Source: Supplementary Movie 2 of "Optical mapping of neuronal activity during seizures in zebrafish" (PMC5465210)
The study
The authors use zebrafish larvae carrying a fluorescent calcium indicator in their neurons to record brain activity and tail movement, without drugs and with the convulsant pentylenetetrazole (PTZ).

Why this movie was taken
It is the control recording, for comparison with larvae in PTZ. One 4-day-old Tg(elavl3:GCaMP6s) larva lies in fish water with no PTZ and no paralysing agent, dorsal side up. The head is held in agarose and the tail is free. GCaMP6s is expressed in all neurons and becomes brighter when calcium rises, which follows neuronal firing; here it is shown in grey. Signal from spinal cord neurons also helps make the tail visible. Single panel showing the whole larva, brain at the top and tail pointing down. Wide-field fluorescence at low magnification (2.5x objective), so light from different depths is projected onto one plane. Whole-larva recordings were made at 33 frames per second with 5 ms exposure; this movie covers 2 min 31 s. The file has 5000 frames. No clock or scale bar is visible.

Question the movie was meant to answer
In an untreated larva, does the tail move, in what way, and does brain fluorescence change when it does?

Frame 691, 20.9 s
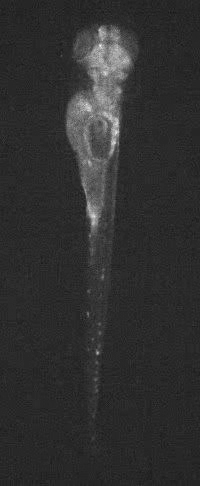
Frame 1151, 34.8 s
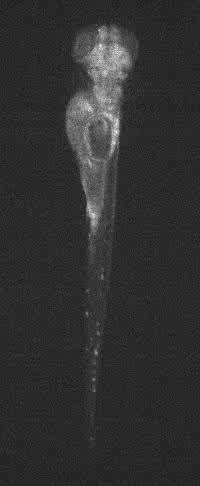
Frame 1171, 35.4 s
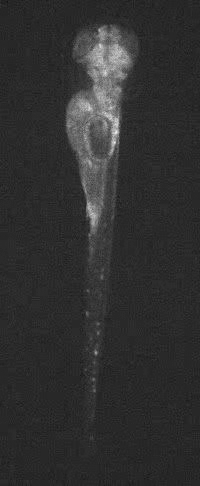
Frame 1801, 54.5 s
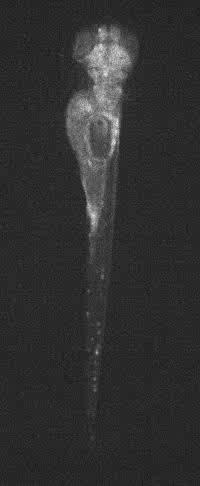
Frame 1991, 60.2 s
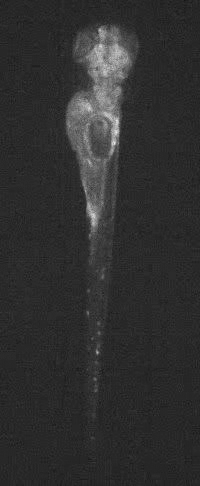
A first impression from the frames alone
One local midbrain group fires repeatedly, at shortening intervals, sometimes without movement and sometimes just before a bend. The same edge of the midbrain brightens near 21, 74, 114, 135 and 147 s. The measured gains are several per cent, about 17%, 8%, 16% and 20%. The successive gaps are roughly 53, 40, 21 and 12 s. The 74 s event falls in motor quiet with no bend for over 5 s, and the matching edge on the other side changes little. The events near 21, 135 and 147 s begin shortly before a bend. Spontaneous tectal assemblies are known. A one-sided group that recurs at an accelerating pace and is only loosely tied to movement is not explained by the background. Five events could shorten by chance. Light exposure, rising arousal or a fixed visual edge in the chamber could each drive it. The slight body roll may also expose one tectal lobe better than the other.

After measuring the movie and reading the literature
One patch of fish visual brain flickers irregularly
In one untreated zebrafish larva, a small patch at the back outer edge of one half of the main visual brain area clearly lit up four times in two and a half minutes, with five weaker and less certain flashes, but with no proven speeding-up or link to tail flicks, which fits the already known spontaneous activity of this area.

What fails comes first: neither the shortening gaps nor the lead before bends is supported, and the cause cannot be tested in this movie.

The larval tectum is a map of visual space, and small groups of its neurons are known to fire together without a stimulus. Is this flashing edge something more?

The flashes are real. In this one control larva, a patch at the caudolateral edge of the image-right tectum rises by 10, 19, 19 and 27% at 20, 74, 135 and 147 s, then fades over seconds. These four stand where a sign-flipped search finds none. Three show a compact focus at the same place; the 20 s event is broader and faint. Head shifts are too small to matter. The 74 s event occurs with the tail still, 5.7 s before the next bout. So one of four secure events has no bend near it.

The reader's fifth event, near 114 s, is weaker and slightly displaced. Four similar weak events, at 45, 70, 92 and 99.5 s, were left out. These five cannot be separated one by one from noise, since the flipped search finds two to five at the same thresholds.

The gaps do not shorten reliably. The four secure events give 54, 61 and 12 s; all nine give 25, 25, 4, 18, 7, 14, 22 and 12 s. The trend leans towards shortening at every threshold but p is 0.14 to 0.79, so a weak trend is not excluded.

Nor is a link to bends shown. The larva makes about 80 detected bouts, more of them late. Two of four secure events start about 0.3 s before a bend, against about one in three expected (p 0.38), and the following bends go to both sides.

Local firing occurs on both sides: 17 upward steps against 1 downward in the left tiles, 41 against 3 in the right. Against the ordinary reading, this spot is stronger than any left tile, 20 versus 13; body roll may contribute, untested. The 1 mM PTZ larva also shows local steps, at other places and with some saturated samples.

The best reading is ordinary spontaneous, or weakly light-driven, tectal activity. The cell group and the cause are inferred. A review I opened describes compact stimulus-free assemblies, some preceding tail flips, so nothing new in kind remains. The source paper plots only whole regions or halves; its Fig S3 shows lower left-right correlation in tectum than in hindbrain, and Fig 4 shows frequent tectal peaks and about one tail movement per second in controls.

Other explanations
1) A fixed visual edge, reflection or the excitation light driving one retinal position: fits a fixed, one-sided site; no stimulus is described; no test can be run here; about 15%. 2) Recurrence accelerating with arousal or light exposure: bouts rise (12, 11, 13, 21, 23 per 30 s) and rho of gaps is negative at all thresholds, but p is 0.14 to 0.79; five random times shorten monotonically 4% of the time, so the reader's sequence alone would look notable, but it mixes four secure events with one weak one and leaves out four similar weak ones; about 4%. 3) Premotor or turn command: 2 of 4 secure events (135, 147 s) start about 0.3 s before a bend, against 0.32 expected within 0.6 s (p 0.38); in the busy period after 130 s, 37% of random times have a bend within 0.5 s; next bends after the four go to both sides (-11, +11, -27, +9 px); about 4%, not excluded for a subset. 4) Motion, illumination or compression artefact: head shift <=0.06 px, yolk shows only smooth decline, 0 sign-flipped events at threshold 8; about 2% for the secure events, higher for the weak ones. 5) One-sidedness from body roll: not separately testable; may explain the weaker left side, but left steps exist (17 up, 1 down).

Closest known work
Nearest opened: PMC6021757, a review of spontaneous tectal activity: compact assemblies without stimulation, formed even without retinal input, higher activation in caudal regions, some preceding tail flips (93% contralateral for turns). Same: compact, one-sided tectal events, partly independent of movement. Differs: neurons resolved there, one wide-field larva here; no turn relation found here. Left as new: nothing in kind, only one more example. Source PMC5465210 (opened): regional peaks only. Romano 2015 (PMC4353685) and Pietri 2017 (PMC5437726) could not be opened and are known only through the review. PMC6161857, PMC6262979 and PMC10667368: titles and openings only.

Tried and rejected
Shortening gaps (seven thresholds, p 0.14 to 0.79). Bend lead (windows 0.6, 1.0, 1.5 s, all p >= 0.3). Consistent bend side. Head-shift and bleaching artefacts for the secure events. Strict one-sidedness. My own first claim of nine events is narrowed to four secure and five uncertain after a sign-flipped test at the site. Map search over the whole tectum gave 27 local steps against 9 sign-flipped, so its weaker single events are not relied on. Two scripts stopped on errors (rerun as 19; end of a check, rerun as 39). Only every ninth frame was available (0.27 s), so brief bouts may be missed and leads are known to about 0.3 s.

